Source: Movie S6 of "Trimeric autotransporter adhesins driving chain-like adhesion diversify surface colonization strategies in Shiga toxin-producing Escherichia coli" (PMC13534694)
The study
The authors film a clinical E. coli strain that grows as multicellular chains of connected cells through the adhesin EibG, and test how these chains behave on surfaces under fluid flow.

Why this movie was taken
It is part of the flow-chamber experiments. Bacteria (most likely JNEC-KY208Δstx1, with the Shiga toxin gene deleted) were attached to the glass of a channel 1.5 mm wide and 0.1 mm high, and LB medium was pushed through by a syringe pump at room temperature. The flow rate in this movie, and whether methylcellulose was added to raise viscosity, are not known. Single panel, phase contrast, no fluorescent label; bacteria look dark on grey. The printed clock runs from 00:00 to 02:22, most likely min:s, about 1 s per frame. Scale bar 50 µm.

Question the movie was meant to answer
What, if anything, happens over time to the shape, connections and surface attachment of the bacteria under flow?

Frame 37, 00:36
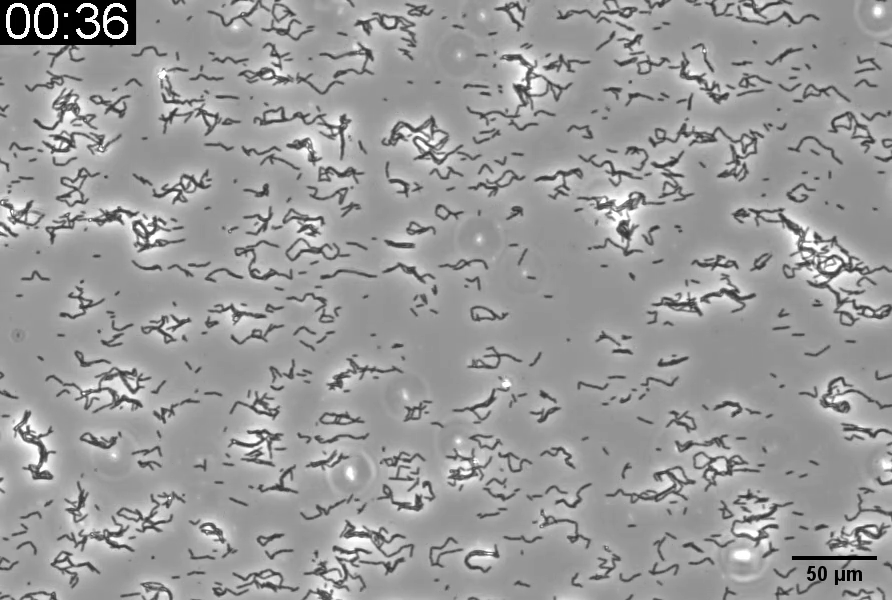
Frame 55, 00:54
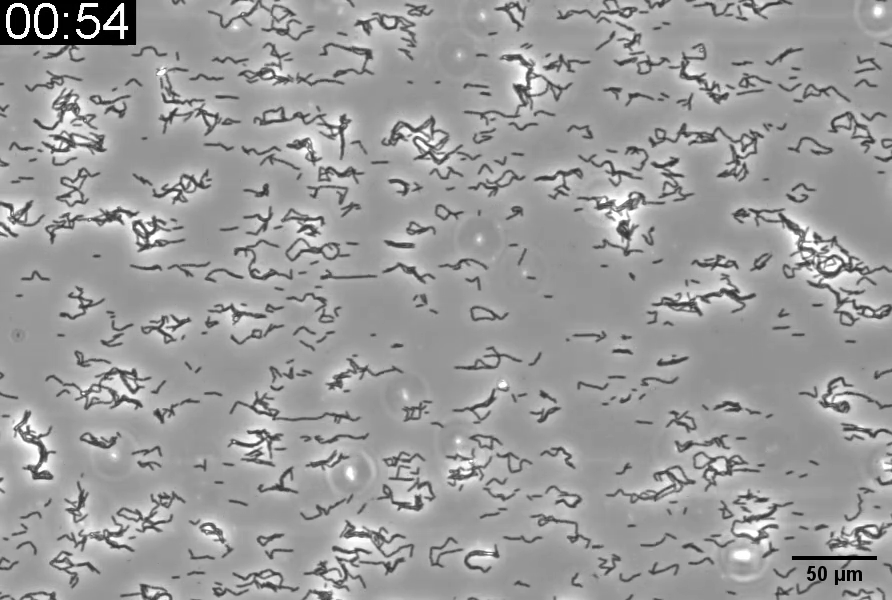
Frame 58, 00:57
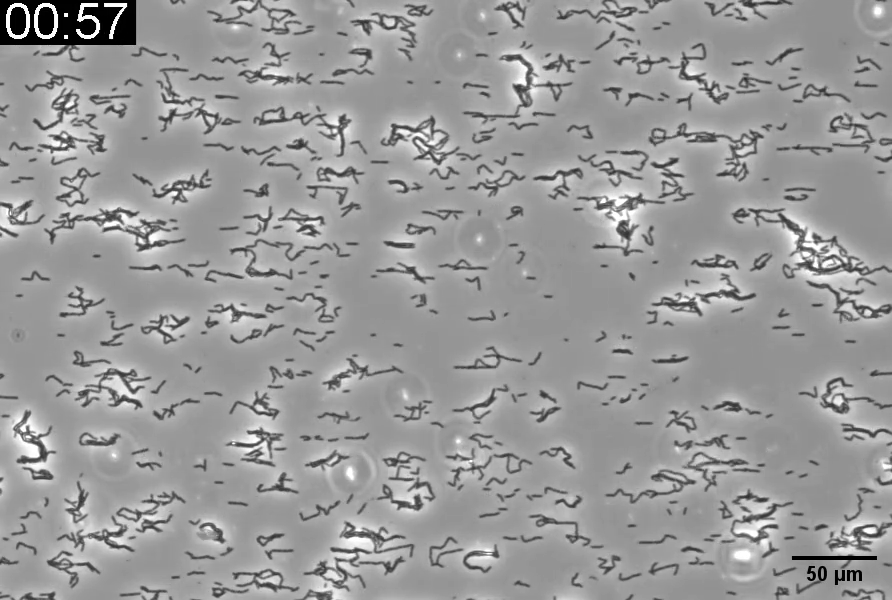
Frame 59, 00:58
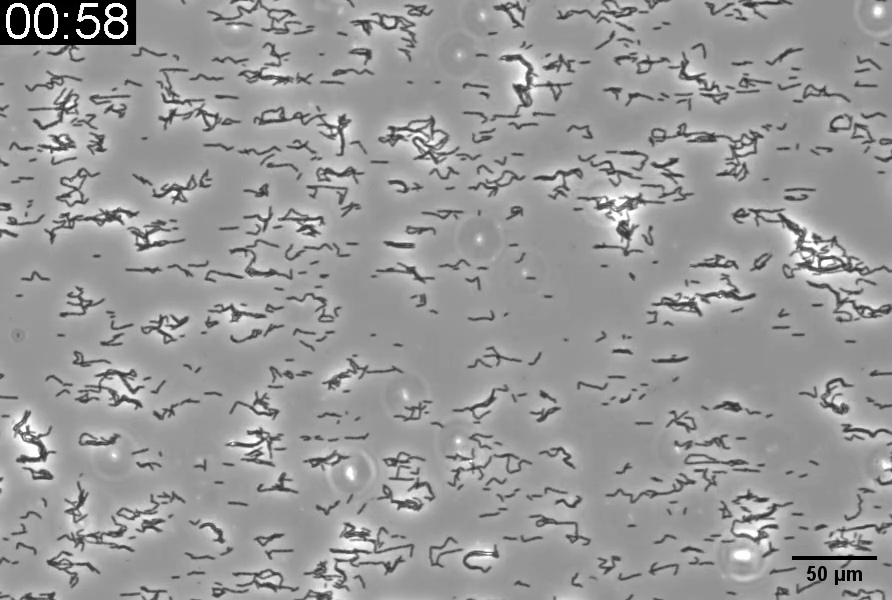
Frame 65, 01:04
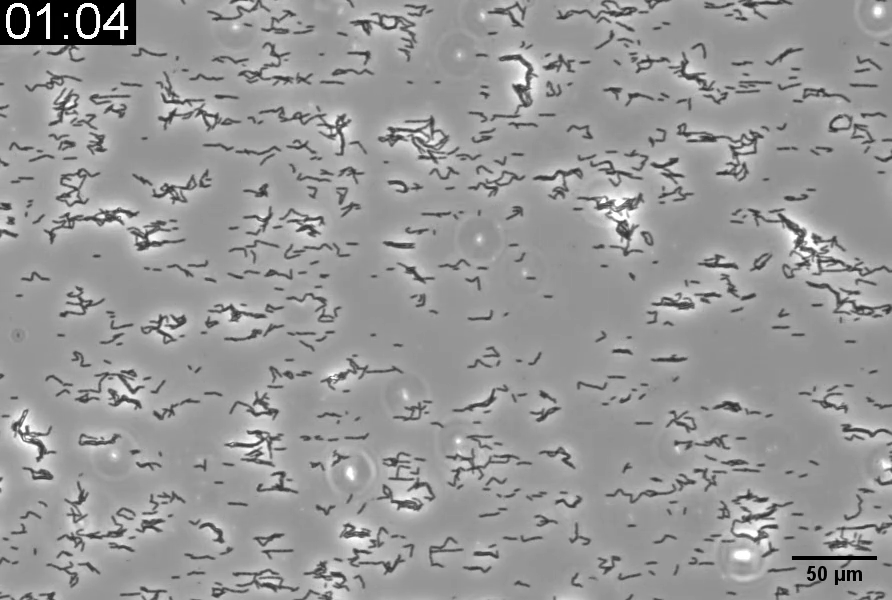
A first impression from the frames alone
Long straightened chains survive only about 1 to 3 s, while short straightened strands hold for most of a minute: a possible length limit set by link strength. Frames show: the long chains pull straight at 00:53 to 00:54 and lose their free part at 00:55 to 00:56. The lower-right clump repeats this at 00:59 to 01:02. Shorter far-left strands that straighten at 01:25 to 01:31 remain until at least 02:00. Established: drag adds up along a tethered strand, so tension is greatest at the link nearest the anchor and grows with length. Inference: EibG-linked chains may have a maximum free length at a given shear, so flow would trim them to a characteristic size and set the size of the fragments released. The final distribution of free lengths could then serve as a force gauge for the cell-to-cell link. The two groups also straightened at different times, so a change in flow or a difference in anchoring is an alternative.

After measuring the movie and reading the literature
Fast flow snaps straightened bacterial chains within seconds
When a very fast flow is switched on, loosely held bacterial chains are pulled straight and many snap within seconds, but the movies do not establish that a chain's length decides whether it survives.

Two tests the length-limit idea needs went against it or could not be run. In Movie S4, survival of straight strands did not depend on length at 6.5 mm/s (98 strands, rho -0.02) or 22 mm/s (74, rho 0.18), and lengths did not shrink with stress. Break position cannot be resolved at one frame per second.

What is seen is breakage at flow switch-on. The caption says 55 Pa flow enters from the right at 50 s and names the movie 'Chain breakage at high flow'. Image change jumps at frame 54 and fades later, and large connected components fall from 80 to 30. The left-half chain, 33.5 um, straightens by frame 55 and in 56 only its two ends remain, so it was held at both. The right-centre chain, 19-20 um, becomes a 7 um stub. The lower-right clump uncoils and sheds an arm by frame 63. The far-left survivor is 17.1 um, so the examples scarcely differ in length.

After merging repeat tracks, 26 distinct straightened strands remain. Of the 16 straightened before frame 62, 8 were gone within 3 s. Length correlated weakly with loss in that group (rho -0.50, p=0.047), not clearly overall (p=0.07). Of four strands over 18 um, two clearly broke, one was ambiguous and one, held at both ends, survived. Strands of matched length straightened early and late did not differ significantly (4/6 v 2/6). Two straight strands over 25 um that never moved showed no break in 89 strand-frames, which points to attachment along the strand.

Material remained upstream in 9 cases and downstream in 1, with 9 showing neither. Movie S7 shows one nine-cell strand parting at the second junction from its right end. Both fit highest tension near the upstream anchor, but any cut piece is swept away, so the bias does not fix the break site. In S4 at 6.5 mm/s it was 17 v 12. Cause is inferred, not tested.

The source paper already reports stress-dependent rupture at junctions and fragmentation before detachment; its supplement text, captions and Fig S1 contain no length analysis, and main Figure 3 could not be viewed. A critical size set by bond strength is already modelled for Microcystis colonies (PMC13090026). What remains new would be a length limit for tethered chains, which these movies do not show. This is ordinary, reported breakage.

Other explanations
1) Anchoring differences: survivors stuck along their length, doubled, or held at both ends. For: 17.1 um survivor looks doubled; two >25 um survivors never moved; 22.4 um survivor held at both ends. Against: the 33.5 um chain held at both ends broke. About 0.6 as the main reason for the long/short contrast. Free length is not measured directly, so not proven.
2) Weak-link selection: weak strands go first, strong remain, no length rule. For: losses fade with time. Against: none decisive; matched early/late 4/6 v 2/6 is not significant (p=0.57). About 0.5, overlapping with 1.
3) More junctions per long chain, equal risk each. For: would give the weak length trend. Against: nothing decisive; the upstream remnant bias also follows because any cut piece is swept off. About 0.3 as the source of any trend.
4) Pump ramp: movement builds over frames 54-61 although the caption says 50 s. Shifts timing; about 0.3 contributor.
5) Focus or drift artefact: y shift at most 0.5 px and neighbours stay in place. Under 0.03 for the breaks. Tracker artefact does affect the counts (1 of 4 long strands mis-scored).

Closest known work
PMC13534694 (source, opened): same breakage, stress dependence and release; no length analysis in what I read.
PMC13090026 (opened, passages): Microcystis colonies fragment by erosion above a stress, and a critical colony size set by hydrodynamic intensity and bond strength is modelled and fitted. Same idea of a size limit set by link strength; differs in suspended three-dimensional colonies rather than tethered one-dimensional chains. So the concept is known; what would be new is only its demonstration for surface-tethered EibG chains, which these movies do not give.
PMC6403890 (abstract opening only): tension and length-dependent critical shear rate for grafted polymers; unfolding, not rupture.
PMC3683016 (abstract opening only): pili of attached E. coli extend under shear.
The E. faecalis chain/flow study cited by the source as ref 24 was not found or opened. 7 searches found no tethered-chain length limit; recall was poor.

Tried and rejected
Isolated-strand hazard by length, S6: no trend in moved strands; background not zero. Segment tracker, S6: 29 tracks contained duplicates and one mis-scored long strand; replaced by 26 distinct strands, where the early-lost v other length difference weakened from p=0.04 to 0.08 and the matched-length contrast from p=0.10 to 0.57, while the early correlation went from p=0.06 to 0.047. No multiple-test correction; none of these would survive one. S4 at 6.5 mm/s (98 strands): rho -0.02, p=0.87; at 22 mm/s (74): 0.18, p=0.12. S4 upstream v downstream remnant at 6.5 mm/s 17 v 12, p=0.46; at 22 mm/s 9 v 3. S4 90th percentile length 16.6 um at frame 390 and 15.1 um at 447, median 12.0 and 11.6, not the roughly threefold fall expected. S4 tracks were not merged for duplicates, its field is crowded, segments need not be free, and its 6.5 mm/s count starts after the onset seconds, so it is a weak negative. S4 and S6 do not separate free from attached length.

